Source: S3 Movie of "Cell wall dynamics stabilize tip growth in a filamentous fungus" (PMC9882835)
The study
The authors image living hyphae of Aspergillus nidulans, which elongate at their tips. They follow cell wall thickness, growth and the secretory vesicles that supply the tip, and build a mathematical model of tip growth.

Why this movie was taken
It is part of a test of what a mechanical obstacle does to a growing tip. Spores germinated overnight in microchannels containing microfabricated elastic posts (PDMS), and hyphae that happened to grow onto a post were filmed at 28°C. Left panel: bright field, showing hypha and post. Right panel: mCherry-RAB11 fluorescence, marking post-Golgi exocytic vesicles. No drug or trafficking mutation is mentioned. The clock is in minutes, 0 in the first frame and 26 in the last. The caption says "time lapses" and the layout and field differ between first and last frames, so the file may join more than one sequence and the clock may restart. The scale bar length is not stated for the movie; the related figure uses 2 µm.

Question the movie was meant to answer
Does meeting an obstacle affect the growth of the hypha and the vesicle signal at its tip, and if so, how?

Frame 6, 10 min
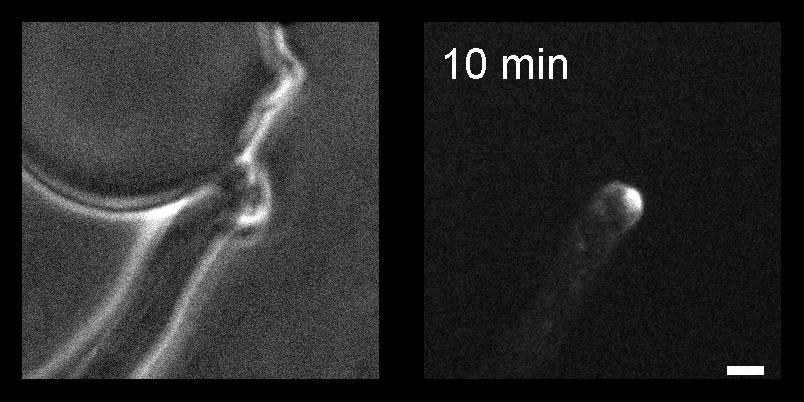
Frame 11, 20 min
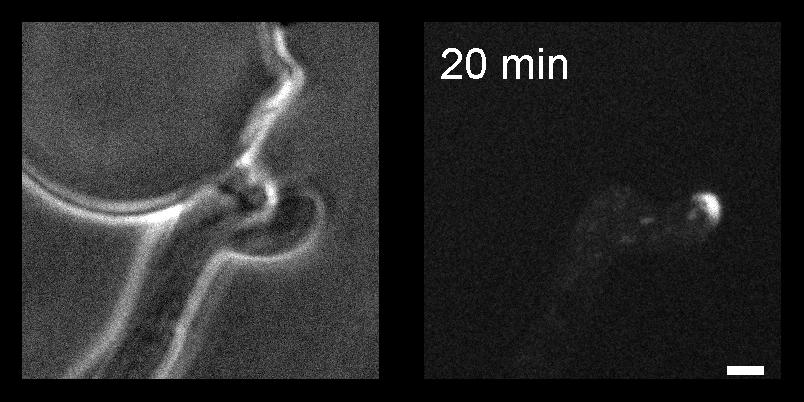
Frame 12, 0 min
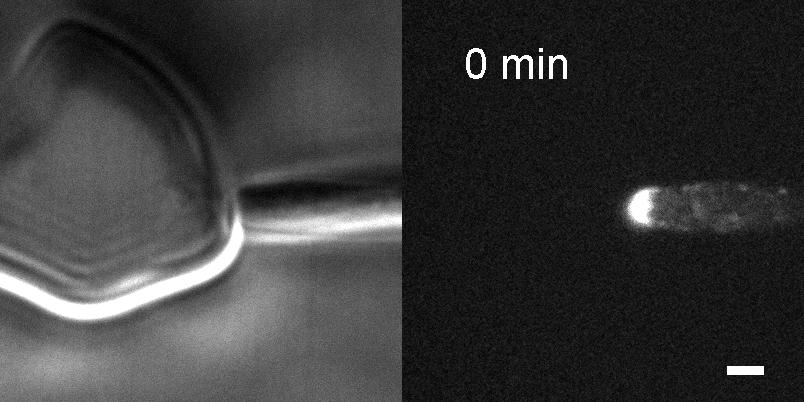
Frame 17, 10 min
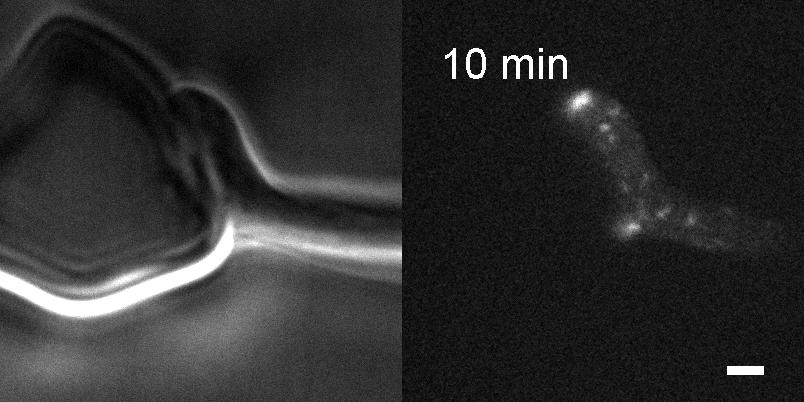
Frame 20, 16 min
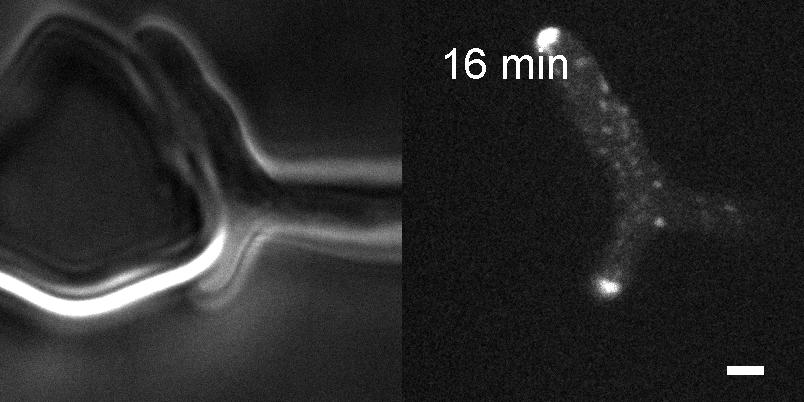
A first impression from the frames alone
Two routes to the same escape: the vesicle cap spreads and refocuses in one hypha, but shrinks to a compact focus that shifts in another. In the first hypha, RAB11 lines the whole blunted dome in patches at 12 min, without loss of total signal, then gathers on the free flank at 14 min. In the third, the cap contracts to a small apical focus by 8-10 min, which is on the flank at 12 min with no intervening lining seen. The background predicts neither difference. Inference: a confined tip in a notch may keep receiving vesicles while its polarity site breaks up, whereas a tip on a smooth compliant face may keep one site that drifts. Two-minute sampling could hide a brief spread in the third, and focus differs.

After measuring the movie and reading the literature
Vesicles line the blocked tip in one hypha
When three fungal tips grew against soft posts, the vesicle signal at the tip broadened in all three and a bright patch moved to the side that grew out, but only one tip showed vesicles lining its blocked dome, so two separate escape routes remain unproven.

The tests that would decide between a sliding growth site and one that breaks up and forms again need fast z-stacks, a polarity marker and matched posts. None can be run on this file. What follows is limited to three hyphae, one blocked episode each.

A growing Aspergillus tip is fed by a cap of secretory vesicles. The first reader saw one blocked tip spread its cap round the dome and refocus it, and another shrink its cap to a spot that moved.

The spread is confirmed, and it is uneven across cells. In the first hypha the blocked dome is lined: the rim exceeds the interior by up to 14.6 grey levels, at 12 min. The other two show no lining, although an added lining of 20 levels would have been found. The lined tip kept its apical signal; the other two lost 26 and 27%. These results favour the reader's contrast and go against a single uniform response.

Other results narrow it. The signal broadens in 3 of 3 hyphae while blocked and tightens again afterwards. In the first hypha the free flank stayed 2.3 to 2.8 times brighter than the rest of the dome in the frames before and during the lining, and the peak advanced along it to the outgrowth. So a complete break-up is not seen, though 2-min frames could hide one.

The third cap's contraction is not established. It is clipped at white before contact, and a fixed-size spot that only dims gives similar areas up to 10 min. That simulation borrows its amplitudes from the same frames, and from 12 min the real spot is somewhat smaller than simulated. The radius of the signal rises during the block. The shaft also leaves the focal plane.

The notch-versus-face explanation is untested: one cell per geometry, and the corner case resembles the face case.

The source paper already reports that the domain spreads, decays and reforms to the side in 79% of cases. Its S5 legend says 'partial dispersal', but the S5 image was unavailable. Figs 4, 5 and S4 hold no obstacle data. In Neurospora, contact angle selects between a shifting vesicle body and one that shrinks, vanishes and reforms; Candida shows smooth shift or oscillation.

What is left is a lining of the blocked dome with signal kept, in 1 of 3 hyphae. I think variable strength of one response most likely (about 60%), two routes about 25%, a lining missed by focus or sampling about 15%. I score it low.

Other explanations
(1) Two distinct routes (lining with dispersal; focus that dims and shifts), whatever the cause: about 25%. For: lining 1 of 3, signal kept in the same one. Against: flank bias never lost in the first; broadening in 3 of 3. 
(1a) The same, set by notch versus smooth face: about 7%, included in (1). One cell per geometry, and the second hypha, at a corner, behaves like the third.
(2) Focus and sampling hide a lining in the second and third hyphae: about 15%. For: the third's shaft leaves the focal plane; 2-min gaps; higher body signal. Against: the rim test detects +20 levels and puncta stay visible, but it cannot find signal outside the plane.
Display clipping as a contributor to the apparent shrinkage, compatible with any of these: about 60%, supported by a check with the circularity and frames 27-29 against it.
(3) Approach angle selects the mode: untested here; image-plane approach angles, 57 and 70 deg from horizontal, are not angles to the post surface.

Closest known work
Nearest: PMC6613077 (passages opened), Neurospora in PDMS: at acute contact (n = 26) the Spitzenkörper moves off-centre and persists; at frontal contact (n = 37) it shrinks gradually without retracting, disappears at about 70 s, and new ones form in two branches. Same: a shifting mode and a shrink-then-reform mode, chosen by contact geometry. Different: species, marker, angle instead of notch versus face; the passages read describe no cortical lining.
PMC4371639 (passages opened), Candida: smooth translocation on tangential contact, lateral oscillation on perpendicular contact.
PMC7488538 (passages opened), Candida in PDMS: active Cdc42 at the tip rises under resistance.
PMC8092280 (passages opened), A. nidulans in 1 µm channels: no post test.
PMC9882835, source: spread, decay, reform.
Left as new: rim lining of the blocked dome with apical signal kept, in 1 of 3 hyphae.

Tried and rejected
Rim-arc half-widths failed in the second and third hyphae because body signal passed the threshold. Whole-field totals of frames 17-20 include clock text. Brightest-300-px share is blunted by clipping in the second and third and was replaced by one metric for all three. My earlier comparison of bright-patch shares used different metrics for the two hyphae and is withdrawn. No Gaussian fit for frame 7. First profile script failed on array size. Drift rejected. Sorbitol movie: the patch dims and returns off-centre without a post; free-growth movie: the patch stays near the apex; both judged by eye.

